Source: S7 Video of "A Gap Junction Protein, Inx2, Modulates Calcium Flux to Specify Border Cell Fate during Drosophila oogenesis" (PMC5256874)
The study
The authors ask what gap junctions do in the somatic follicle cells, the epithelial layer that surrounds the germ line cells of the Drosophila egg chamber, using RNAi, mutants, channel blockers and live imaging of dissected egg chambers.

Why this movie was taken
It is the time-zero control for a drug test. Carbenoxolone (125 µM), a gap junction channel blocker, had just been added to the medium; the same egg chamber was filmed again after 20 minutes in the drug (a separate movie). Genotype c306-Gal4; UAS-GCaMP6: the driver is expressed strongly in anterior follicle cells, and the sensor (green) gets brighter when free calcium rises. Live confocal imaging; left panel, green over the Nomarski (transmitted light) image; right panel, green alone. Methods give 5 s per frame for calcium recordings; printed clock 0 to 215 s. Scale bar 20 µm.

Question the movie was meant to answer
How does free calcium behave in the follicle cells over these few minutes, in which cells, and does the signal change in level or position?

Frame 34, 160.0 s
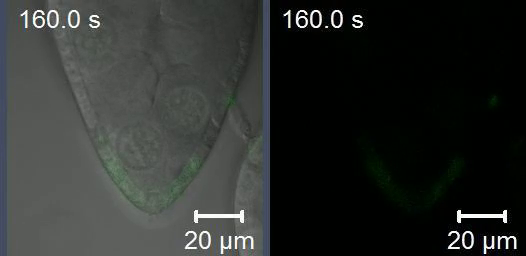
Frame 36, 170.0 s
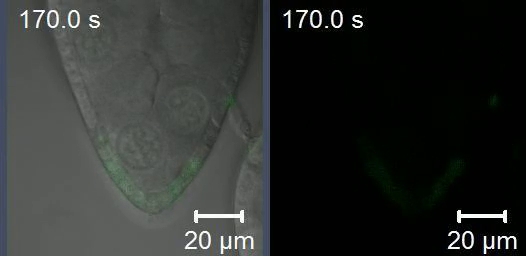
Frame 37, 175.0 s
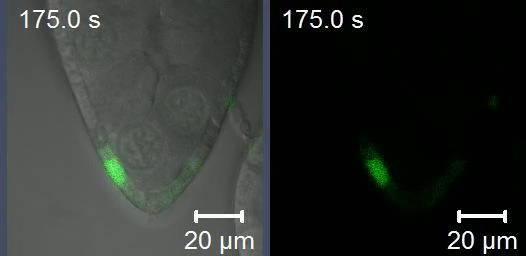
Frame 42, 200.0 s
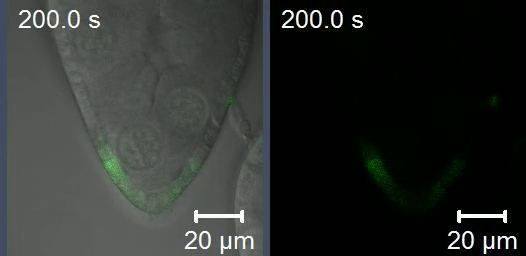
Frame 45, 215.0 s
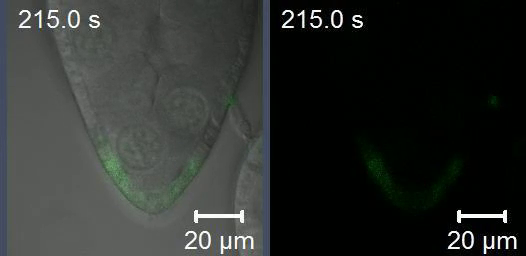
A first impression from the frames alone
Delayed, graded neighbour rises on both sides of a steady active cell. The core is bright in one frame and then nearly flat from 175 to 185 s, while both neighbours keep rising, the apex-side one to about twice rest and the rear one over 5 to 10 s. A steady bright cell should not produce growing glare. The spread fades within about a cell and does not become regenerative. Leak of calcium or IP3 through gap junctions is the inference; an independent slow response is the alternative. If it is leak, this is a direct readout of residual coupling early in the drug.

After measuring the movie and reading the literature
Neighbours brighten late and weakly beside active cell
When one follicle cell of a fly egg chamber fills with calcium and stays bright, tissue beside it often brightens weakly and some seconds later, which fits slow leakage between joined cells, although the route was not tested and the source paper already describes spread between these cells.

What could not be tested comes first. No junction or IP3 receptor was perturbed here, sampling is 5 s in one plane, and the same chamber after 20 minutes of carbenoxolone shows no event. The route between cells is therefore inferred.

What is seen is solid. After a quiet minute, one cell on the left flank lit up at 175 s and stayed nearly flat, +104, +114, +112 grey levels. The apex-side tissue rose +11, +22, +26 near the border and +2, +10, +13 further away; the far rear rose +4, +10, +11. Little appeared beyond about one cell. Both panels agree closely. Light spilling off the tissue beside the core did not grow, and scaling the first bright profile leaves residuals far above resting noise. Clipping, drift and codec carry-over do not explain it. Two corrections: the core rises 6-9%, and most of the near-rear signal is there at once.

The behaviour is common but not universal. In the first event of this movie the rear flank climbs from 19 to 32 while the core holds. In untreated S3 a tip cell holds while two graded steps beside it brighten later. In S12 a flank creeps up for almost a minute and then fires, though its core was also rising. Against this, the tissue beyond the second active cell of the first event, one S3 flank and one S12 flank stay flat, and another S3 neighbour fires fully. In total 5 of 9 flanks in 5 events show weak late growth.

Leak of calcium or IP3 through gap junctions is the best explanation, at about 60%. The Inx2 RNAi movie has no clear far-flank rise, but that is one event a third as large, with a small rise on its lower side, and Fig 5D shows small flank steps despite RNAi. Flanks fade before the core in all three steady-core events. A local release could do that; so could a sensor that compresses high calcium in the core, which would also make the true delay shorter than it looks. Cells outside the focal plane remain possible.

The claim that this reads out residual coupling early in the drug fails: undrugged S3 shows it too.

The paper reports spread from one or two cells to adjacent ones through Inx2, and its Fig 5C plots a weak, slightly late flanking cell without comment. Spread that stops early is described and modelled in wing discs. What is left is a glare-controlled count of a known kind of behaviour.

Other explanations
1) Out-of-plane or oblique neighbours of the cup-shaped epithelium seen through the section (15%). For: single plane, sloped profiles. Against: cell-like steps in S3. Not excluded; needs a z-stack.
2) Independent slow activation or a shared nurse-cell or extracellular trigger (12%). For: follow-up paper reports nurse-cell-coupled flux; some flanks stay flat. Against: bilateral timing locked to one core, decay with distance.
3) Glare or blur (5% for the growth; likely much of the first-frame near-edge signal). Against: flat perpendicular halo, residuals many times the null.
4) Codec, clipping, drift (3%). Against: checks.
5) Sensor compression in the core, compatible with leak: GCaMP may be near its ceiling, so core calcium could still rise while brightness is flat, and later fall while brightness holds. Then the flank would be following its source with less true delay, and the early fading of flanks needs no second mechanism. Partial limit: the same area reached 124-130 in the first event against 104-114 here, so it was not at an absolute ceiling.
Remaining about 5%: unknown.

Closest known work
PMC5256874 (source; opened): nearest. Same tissue, Inx2-dependent spread, weak flanks plotted in Fig 5C. Left as new: a glare-controlled measurement separating weak late flanks from full transmission in S7, S3 and S12, with counts.
PMC8330916 (opened in part): same group; follicle flux spreads to neighbours and couples to nurse cells via Inx2/Zpg. No graded-flank analysis in the passages read.
PMC8601605 (opened in part): wing-disc model with IP3 and Ca2+ diffusing through gap junctions; spikes, limited transients or waves depending on how near standby cells are to threshold. Same kind of spread that stops early, other tissue.
PMC5317010 (opened in part): imaginal discs; confined spikes that travel a short distance, and carbenoxolone-sensitive regenerative waves.
PMC5640625 (abstract opening only): astrocyte waves, proximal part by gap junction.

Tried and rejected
- Glare: off-tissue profiles and scaled-profile residuals reject it as the cause of growth; accepted for part of the first-frame near-edge signal.
- Clipping, drift, codec carry-over: rejected.
- Right cell, frames 13-14: ratio 0.28 to 0.51 but the core still grows; frame 24: lights and fades in one frame, no lag readable. Not counted.
- S3 bottom-left flank (19, 20, 21, 23), S12 lower flank and the tissue beyond cell B in the first event: flat, against a universal flank response.
- S12 second event (frame 18 on): core still rising to frame 22, so not counted.
- S8: no firing. S9: starts bright and decays, with a small bump at frames 30-33 in the mean only.
- Local release as the reason for early flank fading: dropped as a conclusion because sensor compression explains it and the apex-far zone disagrees between panels.
- Residual coupling early in the drug: dropped; untreated S3 does the same.

